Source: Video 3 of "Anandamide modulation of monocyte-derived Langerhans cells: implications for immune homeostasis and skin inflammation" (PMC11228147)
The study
The authors differentiate human blood monocytes into Langerhans-like cells (moLCs) in culture over 5 days and test how the endocannabinoid anandamide affects them, with or without Toll-like receptor (TLR) agonists.

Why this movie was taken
It is one of four calcium recordings comparing vehicle, anandamide, TLR agonists, and anandamide plus TLR agonists. The file has no caption or label; from the file order it is probably the TLR agonists alone (p(I:C) 20 µg/ml for TLR3 and CL075 0.5 µg/ml for TLR7/8), but this is unsure. Live moLCs in a chamber slide are loaded with Fluo-4, a calcium indicator dye (grey, brighter when intracellular calcium rises). Single panel, widefield-type view on an Olympus IX-81 microscope. The methods state one image per second for 5 min, with compounds added around the 1 min mark; no clock or scale bar is visible, and playback timing is not stated.

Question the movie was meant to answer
Does intracellular calcium in moLCs change after the compounds are added, and if so, when and in how many cells?

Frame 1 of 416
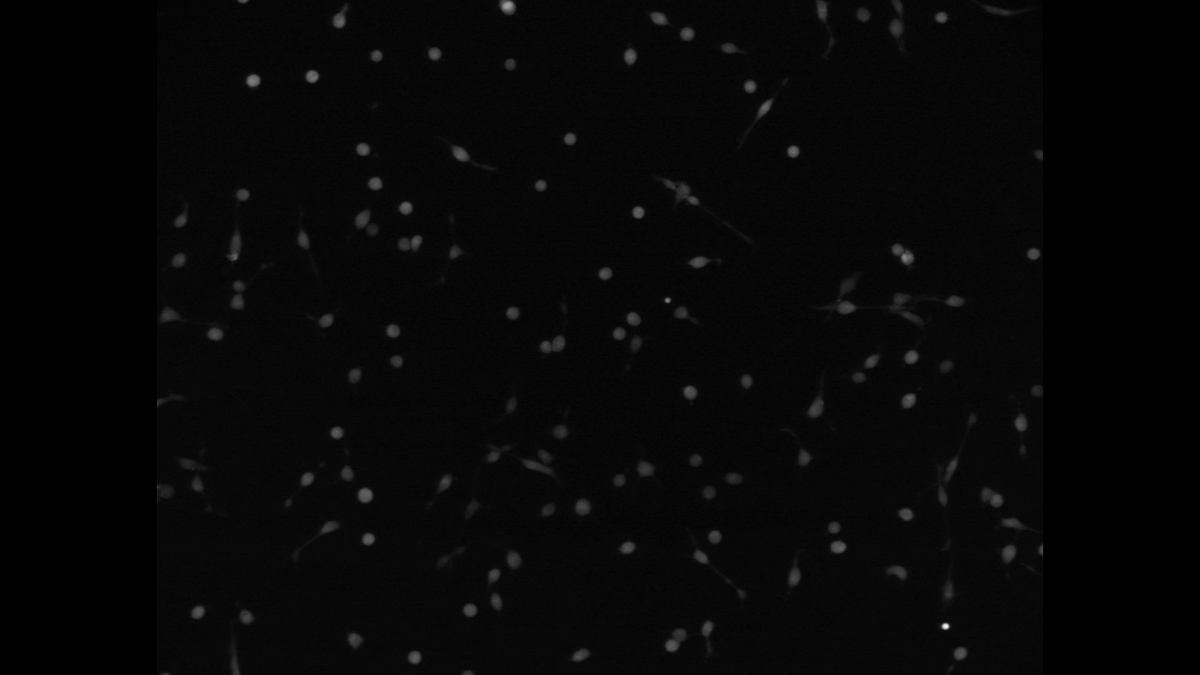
These monocyte-derived Langerhans-like cells appear to be at rest, with cytosolic calcium low in nearly all of them, as Fluo-4 is dim and fairly even across the population. The culture mixes rounded cells with spindle-shaped ones that extend one or two long, thin processes, some touching neighbours; this probably reflects uneven adhesion and differentiation. Rounded cells look somewhat brighter, but Fluo-4 is a single-wavelength dye, so thickness and loading could explain that, and each cell is best judged against its own baseline. Two small, intense spots are probably dying cells or fragments rather than signalling cells.

In leukocytes generally, plasma-membrane and ER pumps hold cytosolic calcium near 100 nM. Receptors coupled to phospholipase C can release the ER store through IP3 receptors, and STIM–Orai channels then admit calcium from outside, giving spikes or plateaus within seconds. TLR3 and TLR7/8 sit mainly in endosomes and signal through TRIF and MyD88 toward NF-κB and IRFs, so their ligands must first be internalised and need not trigger an immediate calcium rise. If this is the TLR-agonist recording, it tests whether such a rise occurs anyway, and how many cells share it. One frame cannot exclude ongoing spontaneous oscillations.

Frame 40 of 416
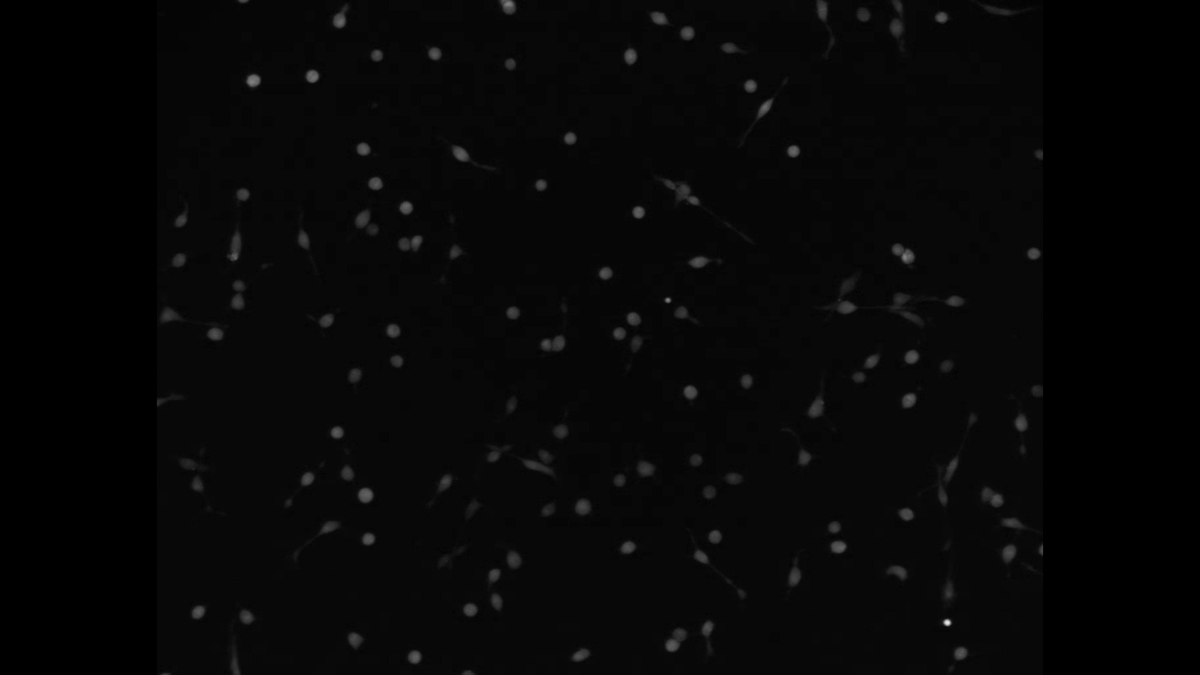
The moLCs hold a steady resting calcium level over this interval. Fluo-4 stays within a few percent of its starting brightness in both rounded and spindle-shaped cells, and no cell shows a clear spike or wave. This weakens the possibility of frequent, large spontaneous oscillations. Pumps and exchangers probably balance calcium leak, so a later rise should stand out against this quiet baseline.

The bath is then disturbed at the end of the interval. A rounded cell at the edge of the field, stationary until frame 36, smears at frame 37 and is gone by frame 40, so it was probably only loosely attached and was swept away. In the same frames the intense spot beside the spindle cells is pushed by about a third of a cell diameter and the whole field shifts very slightly, while the attached cells and their processes keep their places. Such an abrupt pulse is what pipetting compound into the chamber would produce, so this may be the addition itself. The file shows most images about twice, so frame 40 is only about 20 s in at one image per second, or 29 s if the movie fills five minutes. Either is earlier than the planned minute, so the real timing stays unsure.

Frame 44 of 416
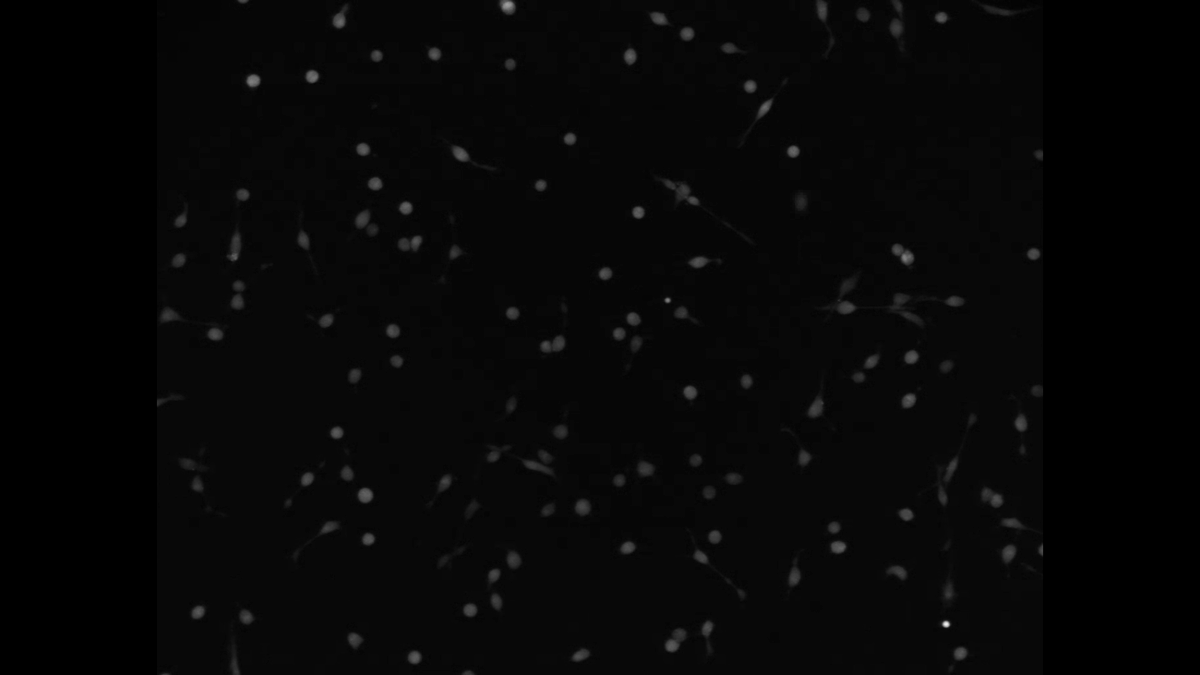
The adherent moLCs remain at resting calcium while the medium above them is still moving: neither rounded nor spindle-shaped cells show a distinct Fluo-4 rise, and their processes stay in place. A dim, blurred body appears at frame 42 in the gap between the clustered spindle cells and the branched group. By frame 44 it has moved about three cell diameters in one direction. Leukocyte crawling is usually micrometres per minute, so a moLC could not migrate this far in a second or two. The body is therefore probably a detached cell or fragment carried by the medium above the focal plane, rather than an attached cell switching on calcium.

It arrives directly after the rounded cell at the edge was swept off, and the intense fragment now swings most of the way back to its old place. The faint background also drops by about a seventh between frames 40 and 44, and the attached cells dim by only one or two percent, too little and too uniform to be signalling. A pulse of this kind fits pipetting of the compound better than slow convection, although a knock to the stage is not excluded and nothing in the movie labels the addition. The flow has not produced a visible mechanically triggered calcium response.

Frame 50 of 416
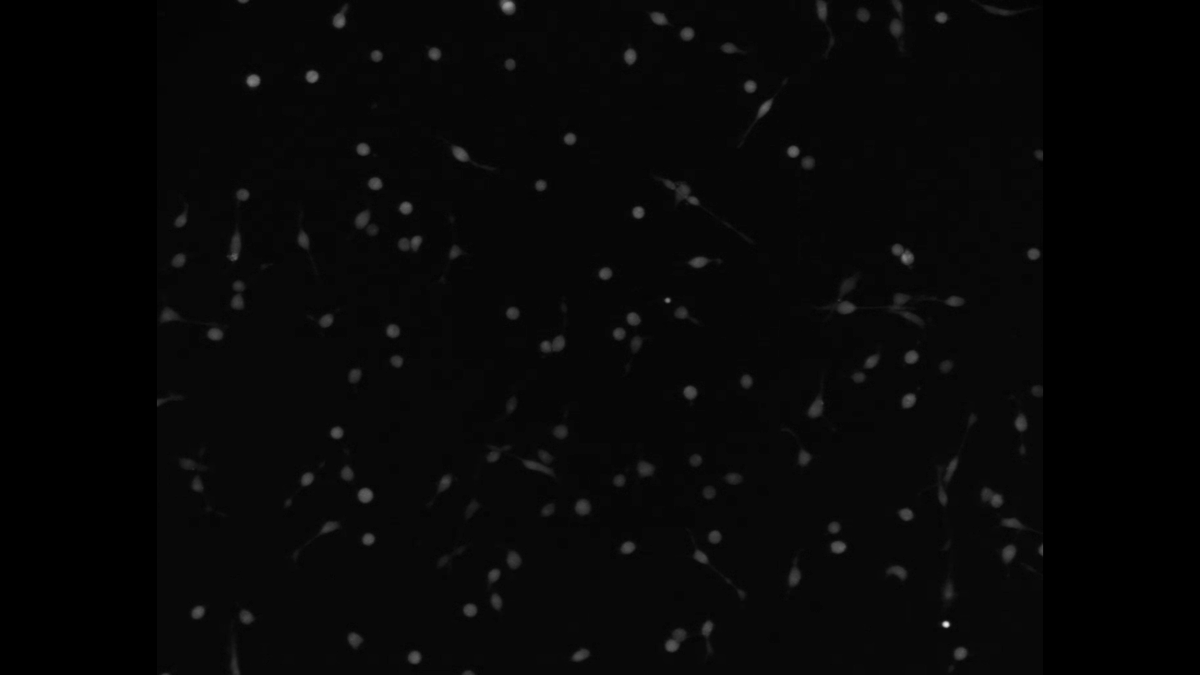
The drifting body now looks like a whole suspended cell settling near the attached population. It slows with each step, changes from a smear to a round, sharper body about as wide as the rounded moLCs, and has nearly stopped beside one of them. This argues against my earlier alternative of a fragment. Its retained Fluo-4 suggests a largely intact membrane, since leaky cells lose the dye. It probably sank into slower fluid near the chamber floor, although the flow itself may also have died down. Its gain in contrast fits coming into focus, so it should not be counted as a calcium rise. Nothing yet shows that it has adhered or made contact with its neighbour.

The resident moLCs, both rounded and spindle-shaped, stay at their own baseline Fluo-4 level. The neighbour shows no rise as the newcomer arrives, so neither the gentle flow nor this close approach has visibly triggered calcium entry.

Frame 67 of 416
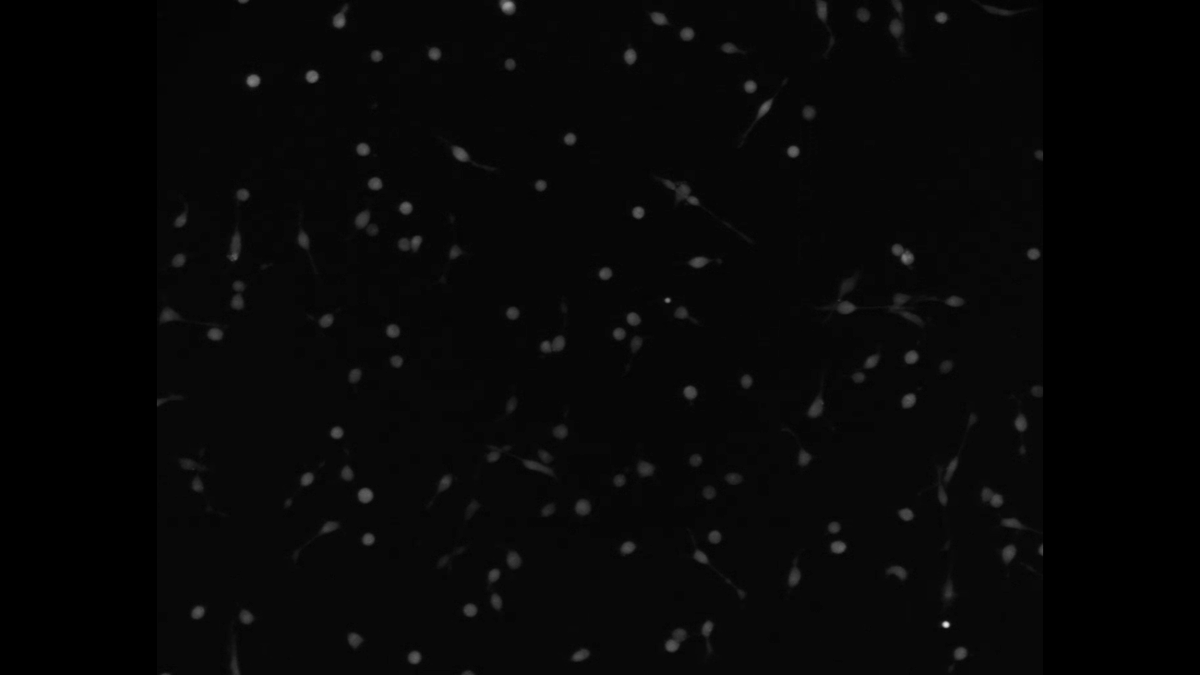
The suspended cell did not settle for good. It swings around the side of its rounded neighbour at a nearly constant distance, little more than one cell diameter between centres, and then carries on, ending about four cell diameters from where it had paused, near the spindle cell. It barely advances while alongside the neighbour, jumps ahead between frames 56 and 59, then drifts on more slowly. That halting, deflected path suggests it brushed the neighbour or met drag near the floor; firm integrin-mediated adhesion would probably have held it. Even this slower travel is too fast for leukocyte crawling, so the medium is still carrying it. The attached cells and the small intense fragments stay put.

Calcium in the resident moLCs remains at rest, with no Fluo-4 rise in either shape class, including the cell being passed. If the disturbance near frame 40 was the addition, this interval ends only about 13 to 19 s after it. Mixing may still be incomplete, so the quiet cannot yet be read as a failure to respond to TLR agonists.

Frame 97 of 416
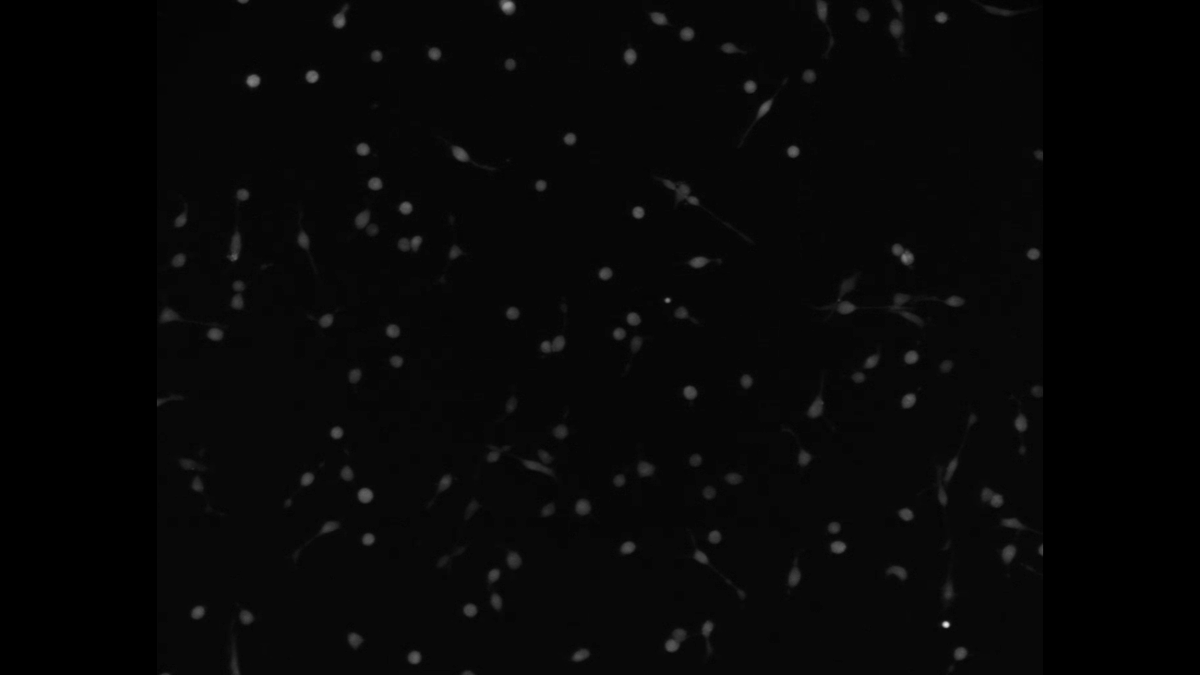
The moLCs still hold resting calcium: neither rounded nor spindle-shaped cells show a Fluo-4 rise that stands out from baseline, and no response spreads between touching neighbours. If the disturbance near frame 40 was the addition, this is about 27 to 41 s later, counting one image per second or five minutes for the whole file; if that disturbance marks the planned first minute instead, more than a minute has passed. On any of these, the population has not given a prompt, synchronised calcium response. Store release through phospholipase C usually begins within seconds of receptor engagement, so early silence would fit endosomal TLR ligands that must first be taken up. Late addition or slow mixing remains possible, especially for p(I:C), a large polymer that diffuses slowly.

The suspended cell drifts on past the spindle cell by nearly three cell diameters, covering about half as much distance per step after frame 82. Its smooth slowing suggests weakening flow or greater drag near the floor. No second jolt follows, and the attached cells keep their positions.

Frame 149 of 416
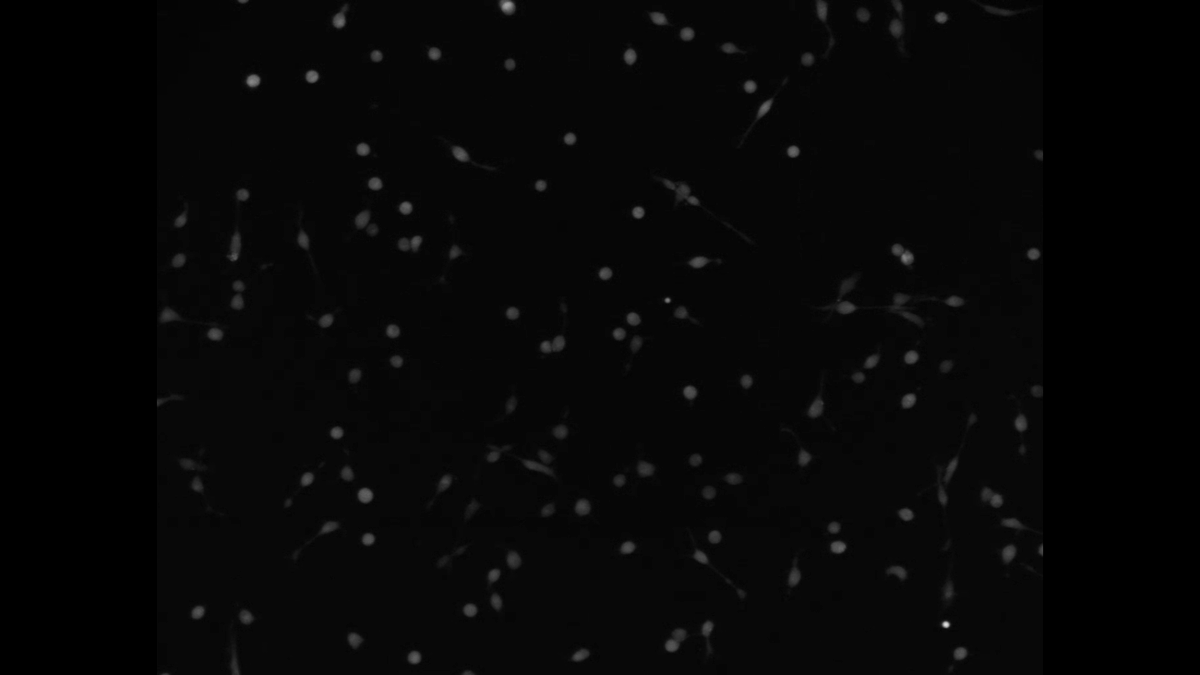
The moLCs keep their calcium at rest for longer. No rounded or spindle-shaped cell shows a Fluo-4 rise above its own baseline, and none spreads through the touching groups. If the disturbance near frame 40 was the addition, the interval ends roughly 50 to 80 s after it, or later if the images are more widely spaced. Slow mixing therefore becomes a weaker explanation, particularly for CL075, a small molecule that should reach endosomes sooner than p(I:C). If this is the TLR-agonist recording, the silence fits MyD88 and TRIF signalling proceeding without a large calcium release. Without a positive control such as ionophore in this dish, though, unresponsive cells cannot be told from cells or dye unable to report a rise.

The suspended cell keeps moving the same way but covers only a little over one cell diameter, far more slowly than before. For a cell about 12 µm wide this is still some 20 to 35 µm/min, fast for leukocyte crawling. The cell stays round and its steady course continues the earlier slowing, so it is probably still drifting in dying flow.

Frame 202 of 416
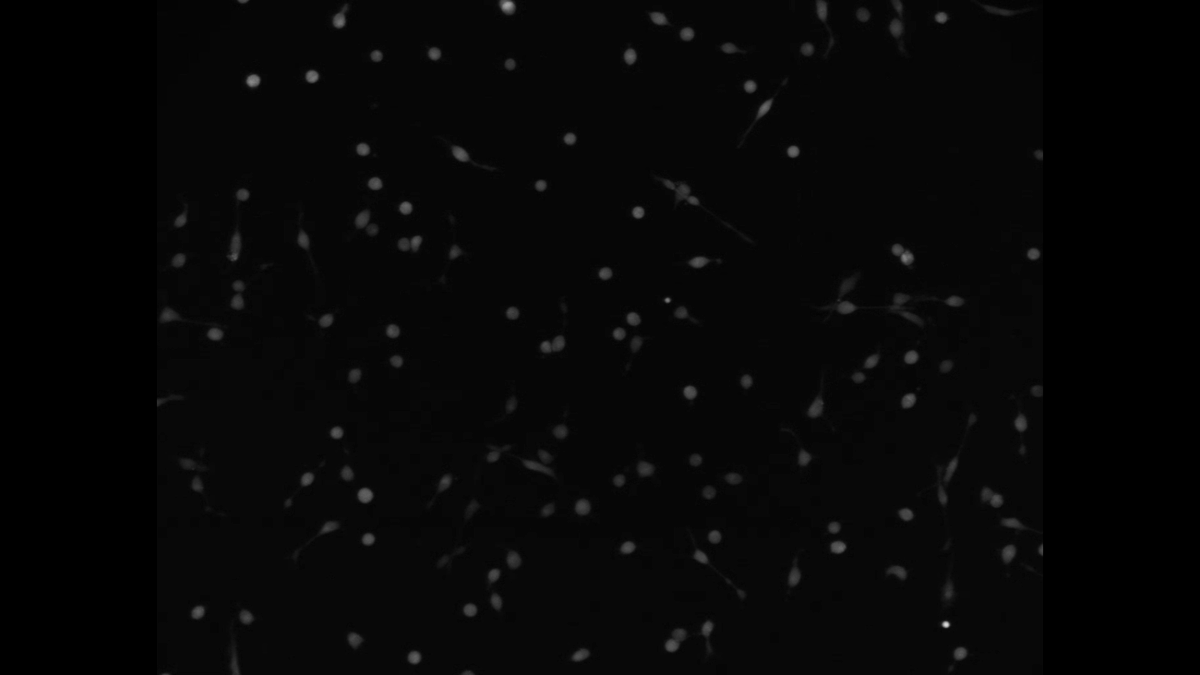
The moLCs remain at resting calcium, now probably about 80 to 115 s after the disturbance that may mark the addition. Rounded and spindle-shaped cells, including the clustered spindle cells with touching processes, keep their own Fluo-4 levels to within a few percent. A sustained plateau should not have been missed. A widespread, maintained store-operated entry through STIM–Orai channels, including one of slow onset, is therefore unlikely so far, although small rises may escape this dye. If TLR agonists are present, their signalling has not produced a visible calcium rise in this window; that says nothing about NF-κB or IRF activation, which Fluo-4 does not report.

The suspended cell advances only about two-thirds of a cell diameter in the same direction, slower again than before. It stays round and its calcium signal does not change. Fading flow is still the likeliest cause, but its speed is now within reach of fast leukocyte crawling, so motion alone no longer excludes weak attachment.

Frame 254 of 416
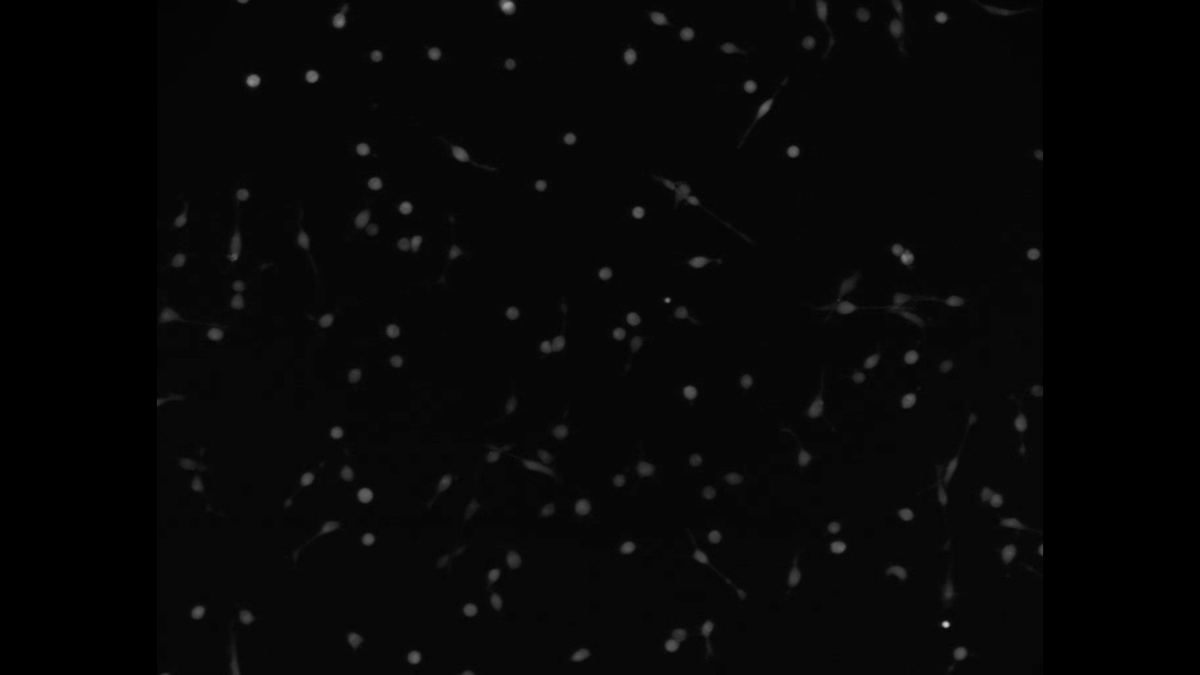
The moLCs continue to hold resting calcium, now probably 1.7 to 2.6 min after the disturbance that may mark the addition. No rounded or spindle-shaped cell, including those in the branched, touching group, shows a Fluo-4 rise distinct from its own baseline. A late, sustained response is therefore becoming less likely too, though small rises could still be missed. Cells also keep their dye and their thin processes, with no sign of widespread membrane leakage or retraction. If TLR ligands are present, endosomal signalling may be under way without a calcium rise large enough to see here.

The formerly drifting cell moves only about half a cell diameter in its earlier direction, slightly less than over the previous interval of equal length. It stays round, extends no visible process and shows no calcium change. Residual flow still explains this best, although slow rolling or weak tethering to the chamber floor is possible.

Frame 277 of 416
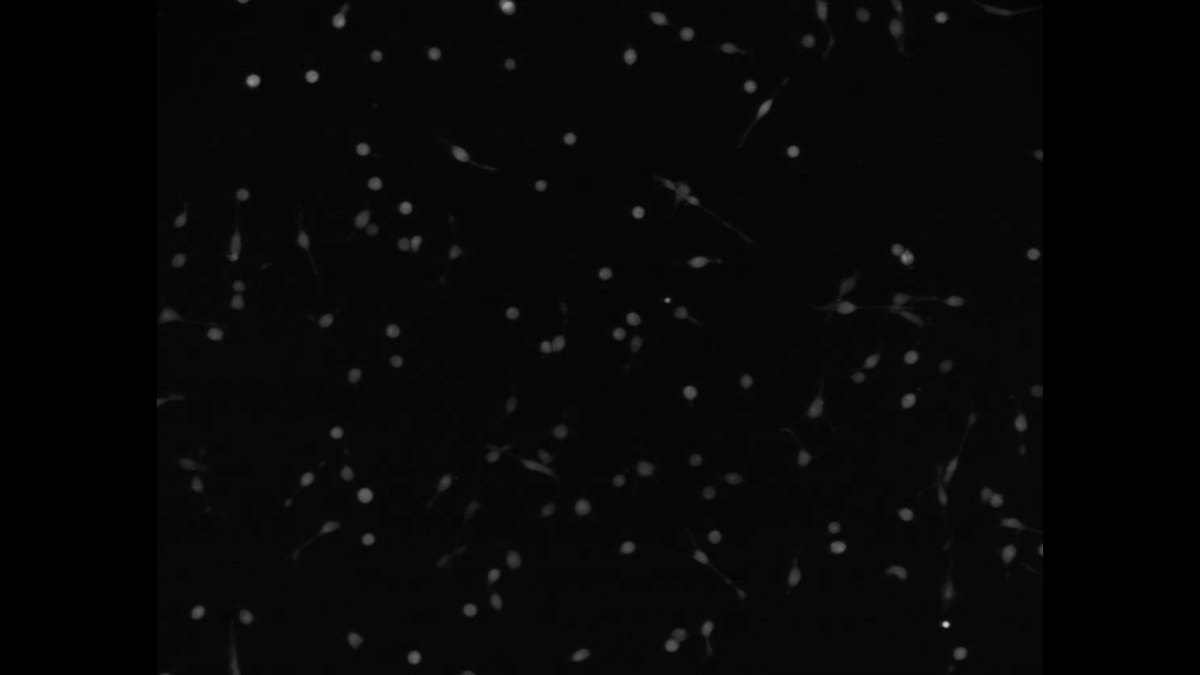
The moLCs keep their calcium at rest, with neither rounded nor spindle-shaped cells clearly departing from their own Fluo-4 baseline, and no rise appears in the touching groups. If the disturbance near frame 40 was the addition, this extends the silence to roughly 1.9 to 2.8 min after it. The stretch is short and adds little new evidence, but it gives no sign of a shared, delayed response beginning as ligands have more time to reach endosomes. Small rises could still be missed, and without a positive control the quiet does not prove that the cells were stimulated or able to respond.

The formerly drifting cell advances by only about a tenth of its diameter, stays round and shows no calcium change. Over this short stretch it moves at roughly half its recent pace, as expected if the flow is dying away, though weak attachment to the chamber floor would look the same.

